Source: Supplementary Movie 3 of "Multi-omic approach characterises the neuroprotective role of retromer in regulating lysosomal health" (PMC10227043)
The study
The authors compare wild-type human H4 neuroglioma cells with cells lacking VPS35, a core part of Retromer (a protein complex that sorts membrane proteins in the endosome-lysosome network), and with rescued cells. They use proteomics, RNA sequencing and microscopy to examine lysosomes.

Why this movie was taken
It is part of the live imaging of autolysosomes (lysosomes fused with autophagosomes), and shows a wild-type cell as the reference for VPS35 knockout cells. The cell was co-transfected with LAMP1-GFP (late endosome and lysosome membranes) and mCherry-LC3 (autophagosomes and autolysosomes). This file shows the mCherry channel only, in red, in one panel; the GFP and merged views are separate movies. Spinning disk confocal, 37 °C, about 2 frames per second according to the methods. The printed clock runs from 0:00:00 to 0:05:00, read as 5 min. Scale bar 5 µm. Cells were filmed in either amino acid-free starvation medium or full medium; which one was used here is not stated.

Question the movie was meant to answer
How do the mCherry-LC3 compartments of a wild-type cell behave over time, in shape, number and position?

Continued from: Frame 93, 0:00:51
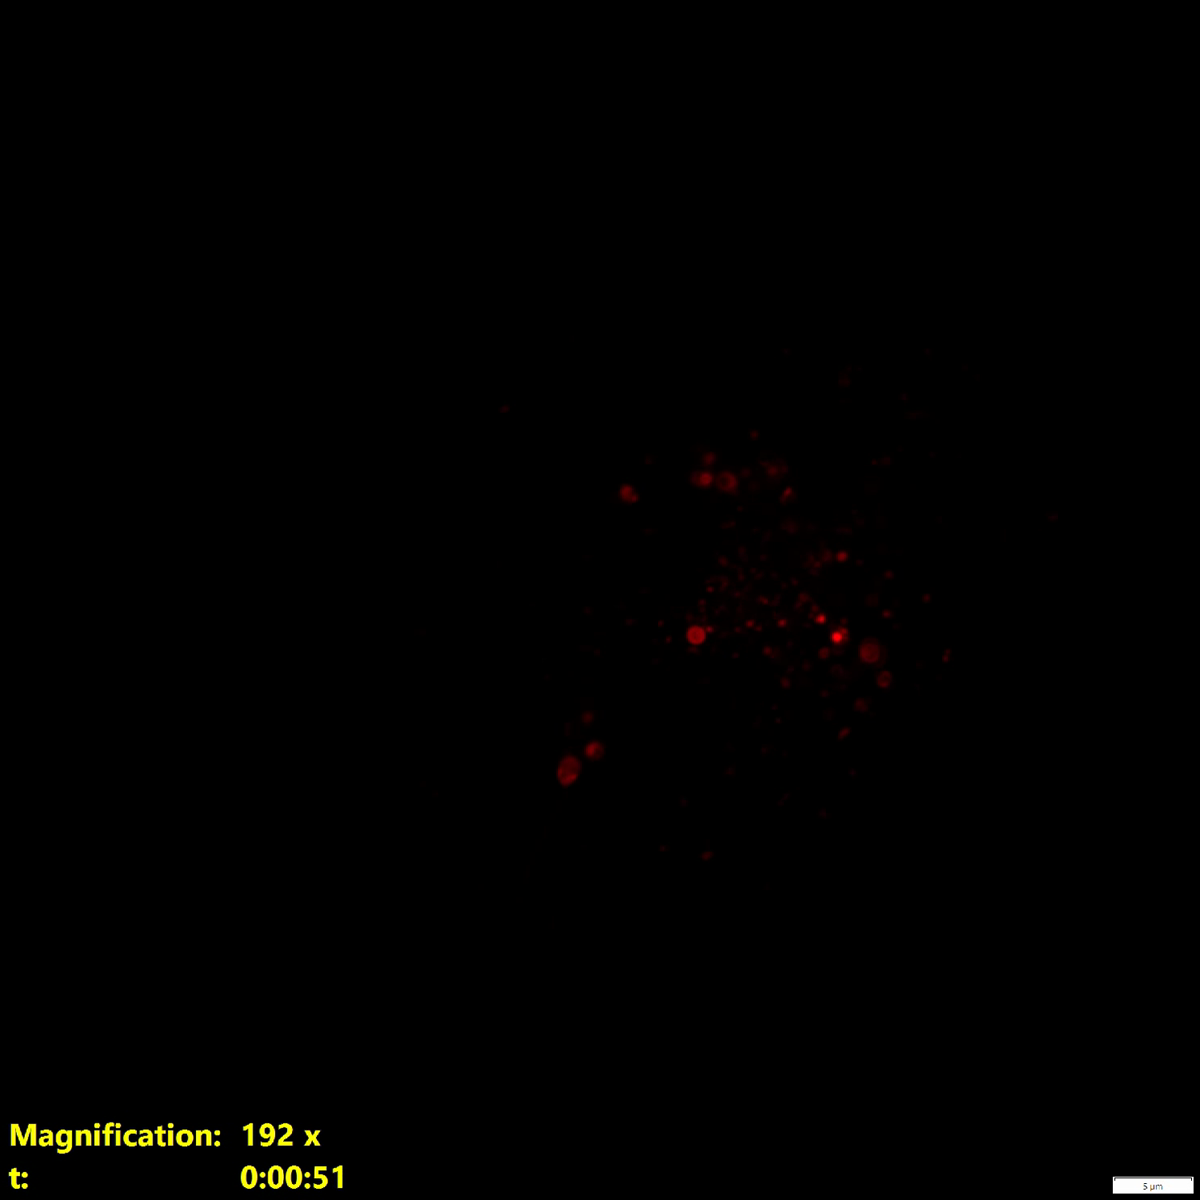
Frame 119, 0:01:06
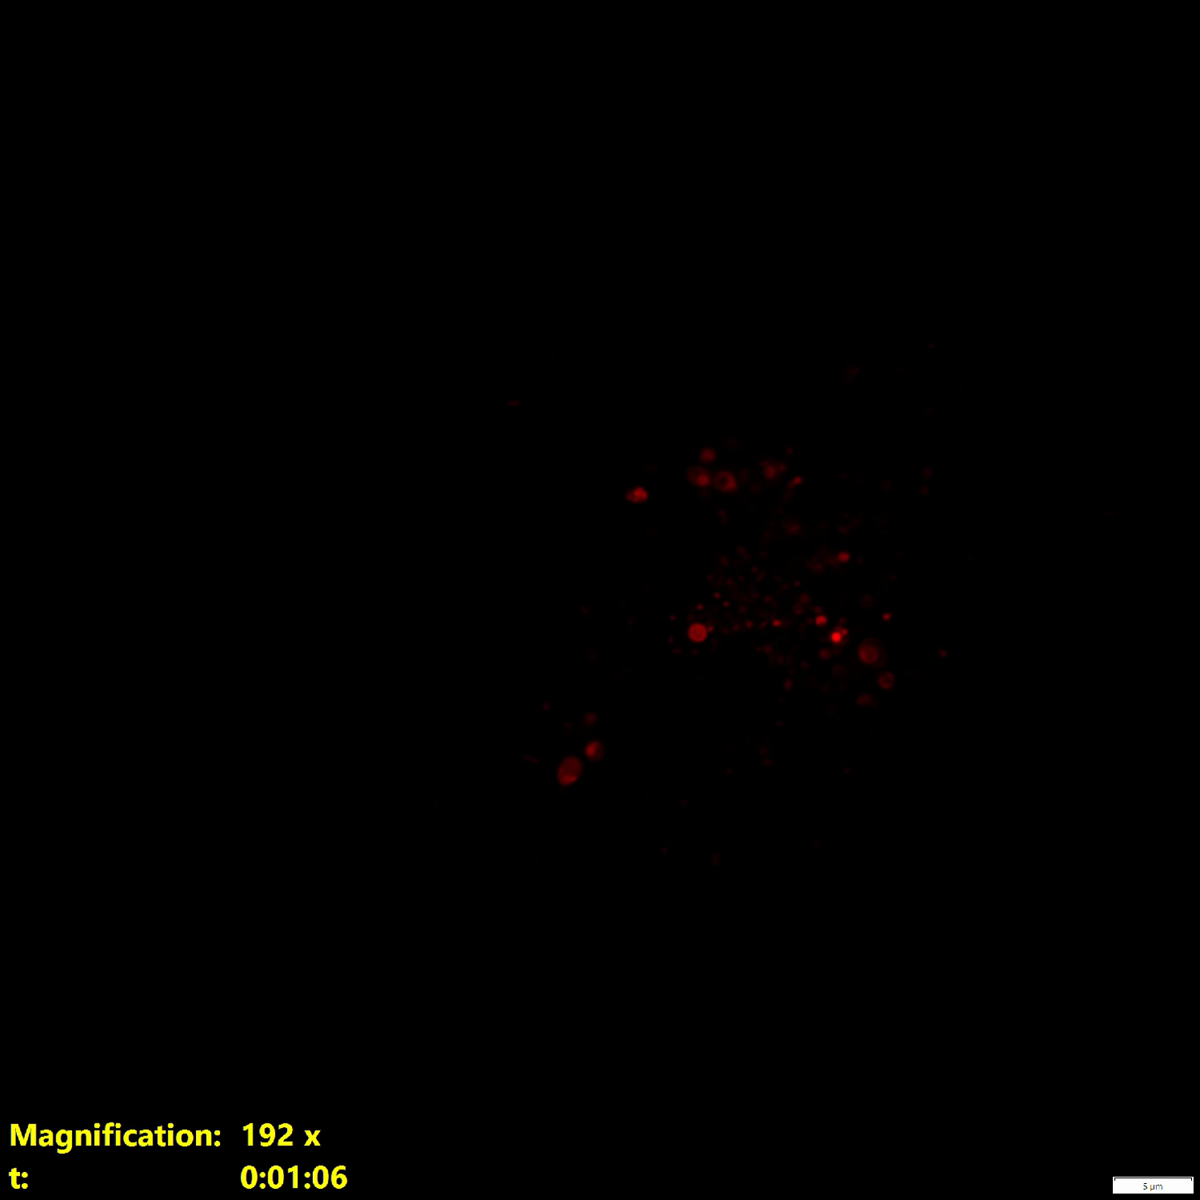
The cell reverses both carriers it had just drawn inward, so these runs look like bouts of back-and-forth transport rather than delivery to the cluster. The one above stops advancing by about 54 s, retreats roughly 1 µm by 59 s, then stalls. The one below turns sharply and runs about 4 µm, obliquely outward, between 51 and 57 s, near 0.8 µm/s, its shape elongated along the path, then stops. Kinesin regaining control from dynein on each cargo is a likely cause, and the curved route may follow one microtubule.

The restless outer pair jumps 0.8 µm outward by 54 s, returns, then creeps a similar distance toward the large bodies above the cluster. Its long axis turns into this direction of travel at about 61 s as the LAMP1-rich partner rolls from one side to the other, so the turn is a rearrangement of two docked compartments.

The ovoid autolysosome still carries its tubule, visible again in mCherry for over 6 µm at 59 s and about 10–11 µm long in LAMP1. Most large bodies stay anchored, with no clear fusion.

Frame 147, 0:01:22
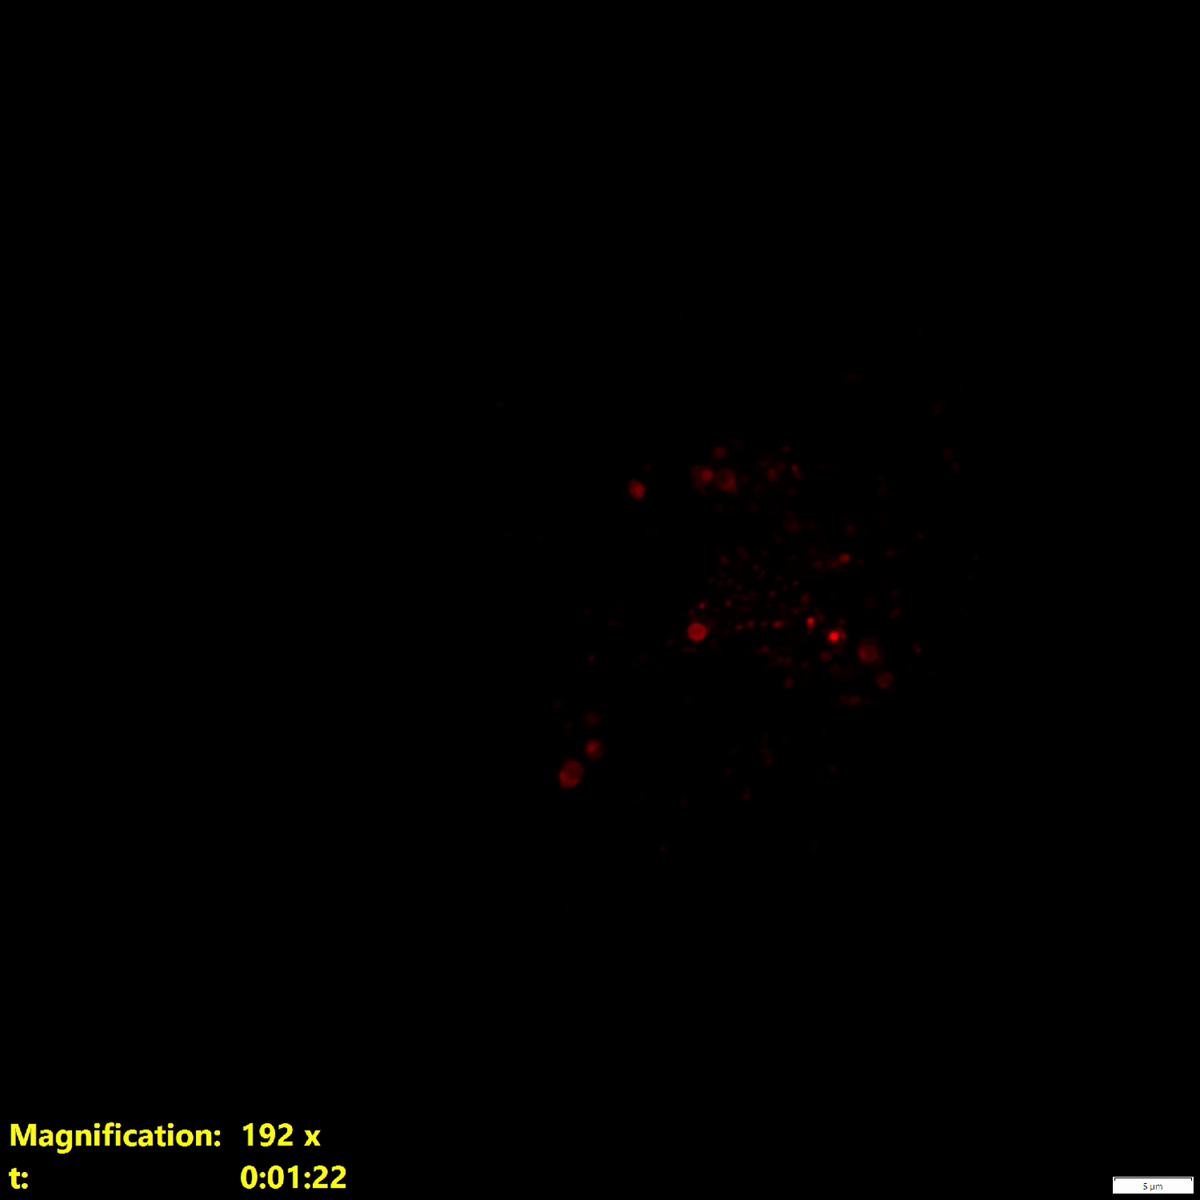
The cell now favours inward traffic among its small autophagic carriers, still in runs broken by pauses. A faint compartment far below the cluster appears to cover about 2.5 µm toward it by 1:09, near 0.9 µm/s, stalls until about 1:17, then advances nearly 2 µm more; its dimness makes identity tentative. A punctum beyond the opposite flank also steps inward by about 1.5 µm in total. Dynein fits both approaches, made from different sides.

In the cluster, one bright compartment shifts 0.6 µm inward by 1:11 and then holds. On the flank, a roundish body begins stretching toward the cluster around 1:17, reaching about 1.5 µm long by 1:22. A pull on its membrane could cause this, but two overlapping compartments would look similar, so tubulation is unproven.

The restless outer pair rests for most of the interval, then moves 0.5 µm outward after 1:19 as its long axis swings round. The ovoid autolysosome becomes rounder and its tubule drops below detection in mCherry, yet LAMP1 shows the tubule still attached and at its longest, 11 µm or more. The tubule has probably become too thin to hold much LC3, so a round body is again no sign that pulling stopped. The large bodies above stay separate.

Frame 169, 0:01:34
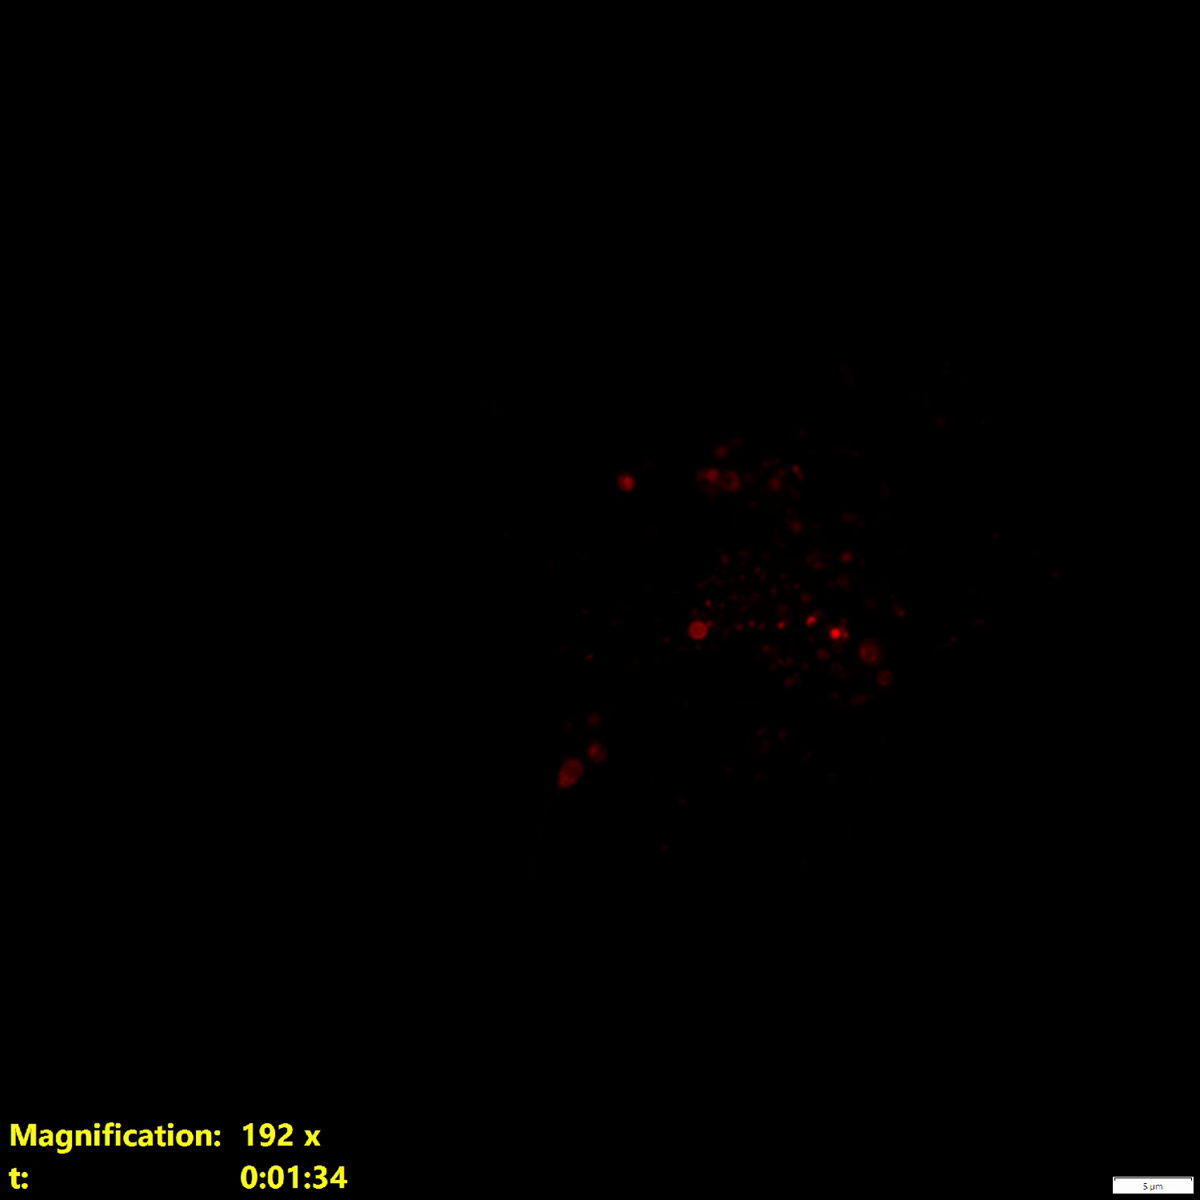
The cell lets its long autolysosome tubule spring back. In the companion LAMP1 view the tubule kinks at about 1:27, and within about 2 s its end hooks over and its length falls from roughly 11 to 7–8 µm. A sudden loss of motor grip near the tip, followed by elastic recoil, fits best; scission of a dim distal piece cannot be excluded. In the same seconds mCherry-LC3 becomes visible along the tubule again, about 6 µm of it by 1:34, and the rounded body is drawn into a blunt taper at its base. A shorter tubule is probably wider, so more of the body's content enters it. Its main body hardly moves.

The restless outer pair creeps about 0.9 µm farther out with no clear reversal, averaging under 0.1 µm/s. That is slow for free microtubule transport and suggests opposed motors or a drag-laden tether.

The stretched flank signal now resolves into two separate objects, favouring overlap over tubulation, although fission cannot be excluded. Below the cluster, faint small carriers reshuffle individually. The large bodies above shift slightly but remain distinct, with no visible fusion.

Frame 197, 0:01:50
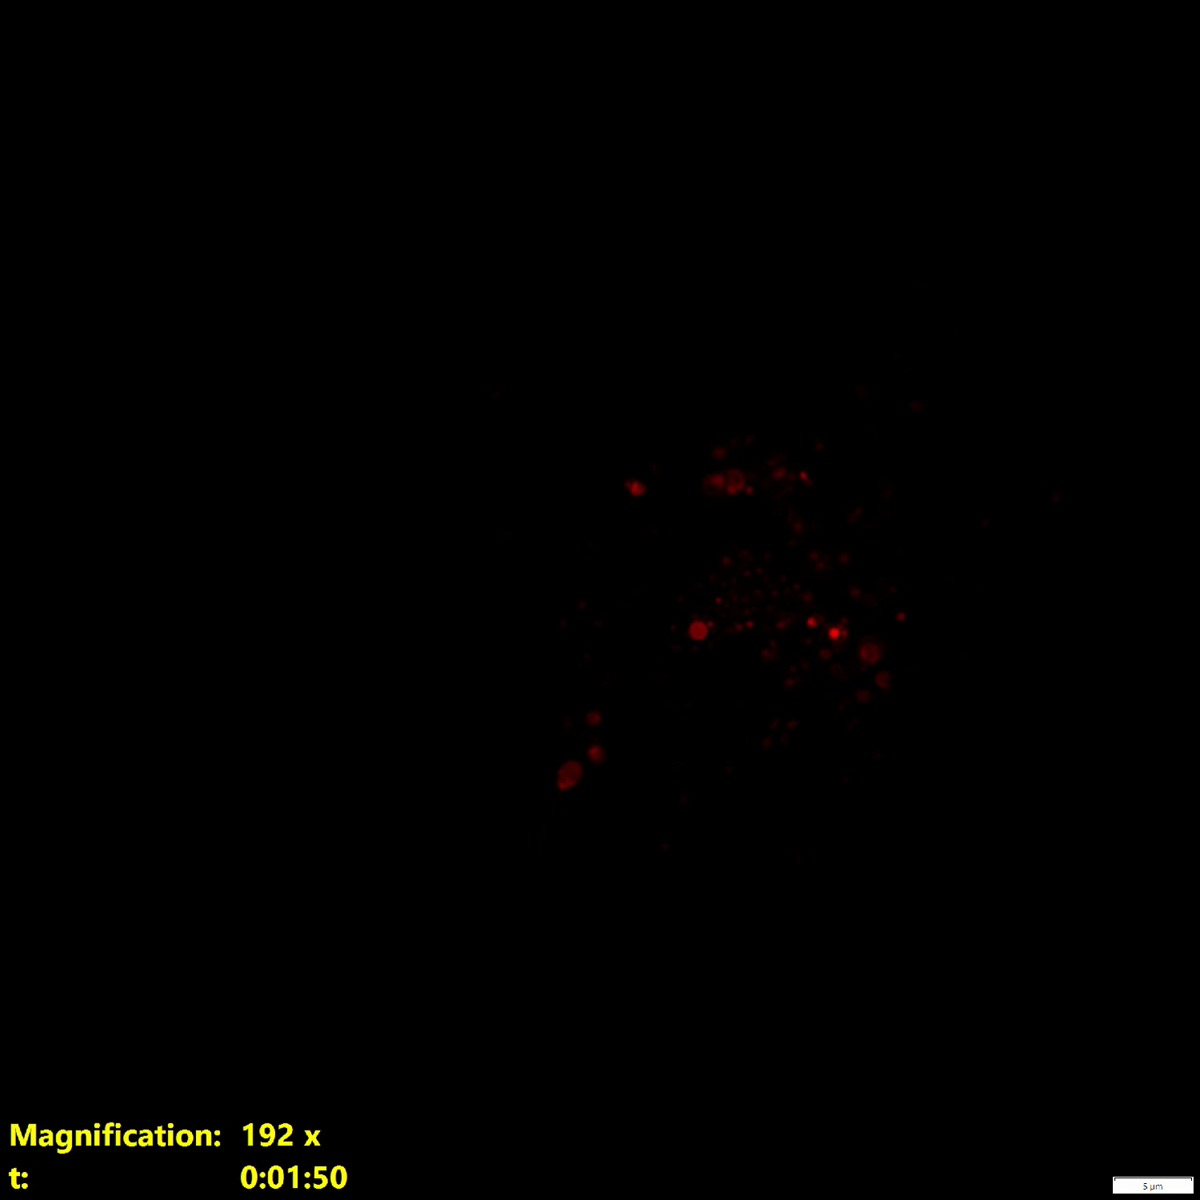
The cell keeps its pointed autolysosome tubulated while the body changes shape at the tubule's root. The tubule holds at about 8 µm in LAMP1 and stays visible as a dim line in mCherry. At its base, the taper retracts by about 1:42 into a broad ovoid whose long axis has swung round; by 1:50 the body is elongated again, with a bright, bulging end pointing away from the cluster. The bulge coincides with a LAMP1-rich spot at the tubule's root, which could be a membrane domain feeding the tubule or a small docked compartment. Since the body's centre barely moves, the force seems to be taken up locally.

The restless outer pair again reverses its outward creep. It moves roughly 0.5 µm back by 1:37, stalls for about 8 s, then edges toward the large bodies above the cluster and ends elongated along that direction. This stop-start behaviour fits opposed motors better than a steady pull.

Those large bodies move closer together, and one looks more distinctly rimmed by 1:50. Their outlines still differ, so this shows contact or overlap, not fusion. Most other large compartments stay anchored, while faint carriers below the cluster reshuffle locally.

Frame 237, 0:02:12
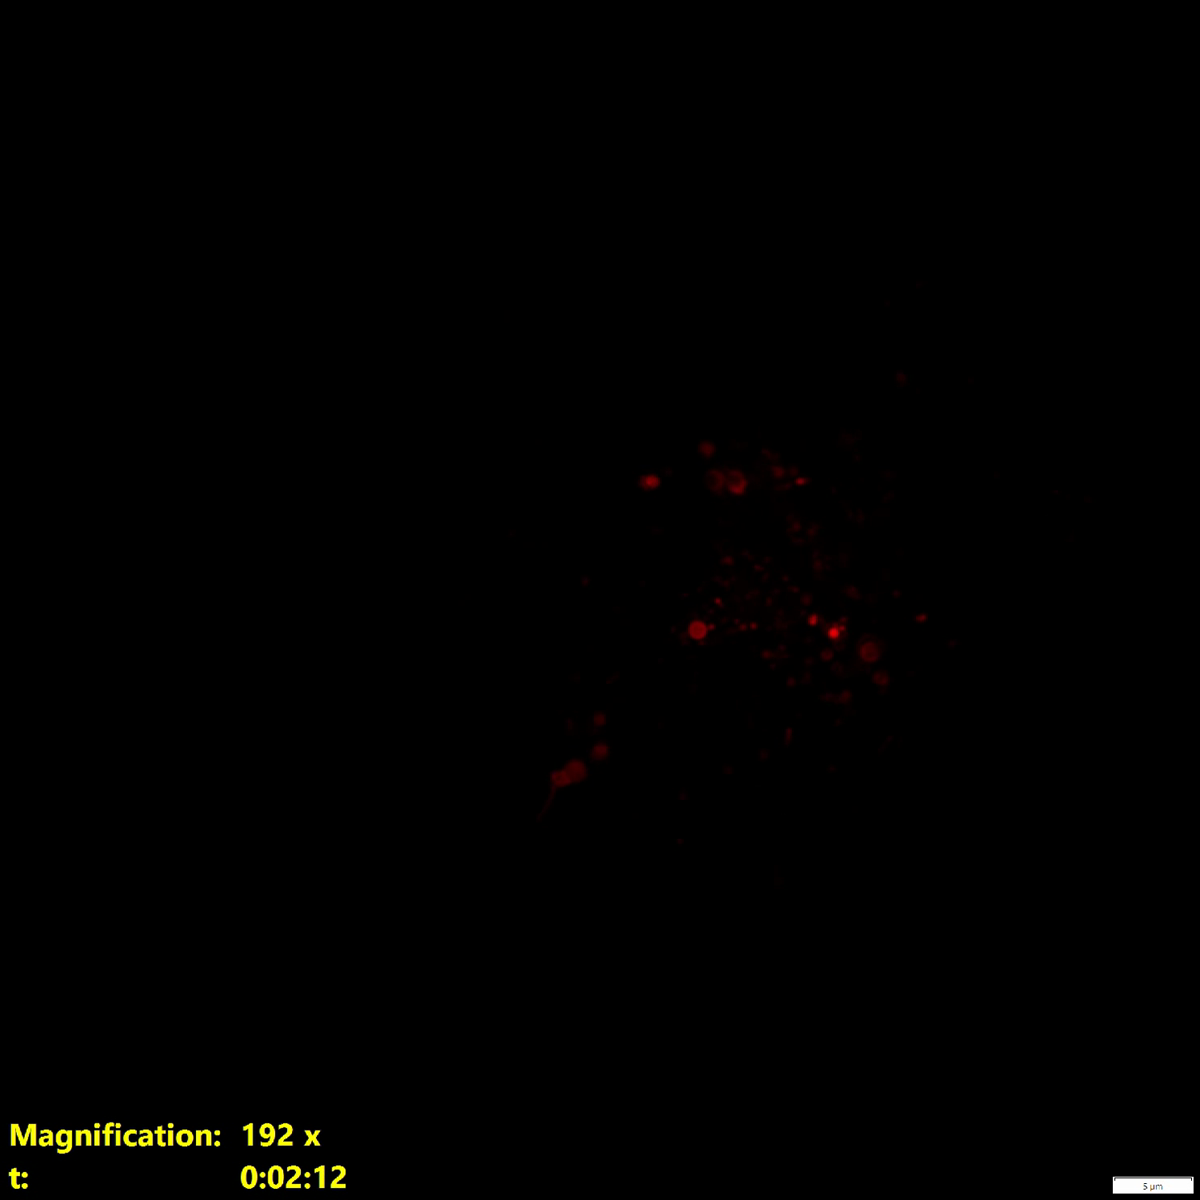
The cell pulls in the long tubule of the pointed autolysosome. A process of 7–9 µm in LAMP1, dim in mCherry, persists until about 2:06. Its tip then runs back at more than 1 µm/s, leaving only 2–3 µm by 2:12. As it shortens it thickens and brightens with mCherry-LC3, and the body pinches into two lobes with the tubule on the outer one. Release of the tip followed by membrane tension is the likeliest cause; the tip can be followed all the way back, so the tubule retracts rather than being cut. Its contents identify it: in another human cell line more than 90% of LAMP1 tubules induced by VPS34 inhibition also carried mCherry from mCherry-LC3, taken to show that they arise from autolysosomes [PMC4585463].

The restless outer pair advances about 1.3 µm toward the large bodies between 1:54 and 1:57, slips back about 0.9 µm by 2:08, then moves in again, now elongated. A punctum on the opposite flank steps outward by about 1.3 µm. The paired bodies above remain distinct, so their contact has still not produced visible fusion.

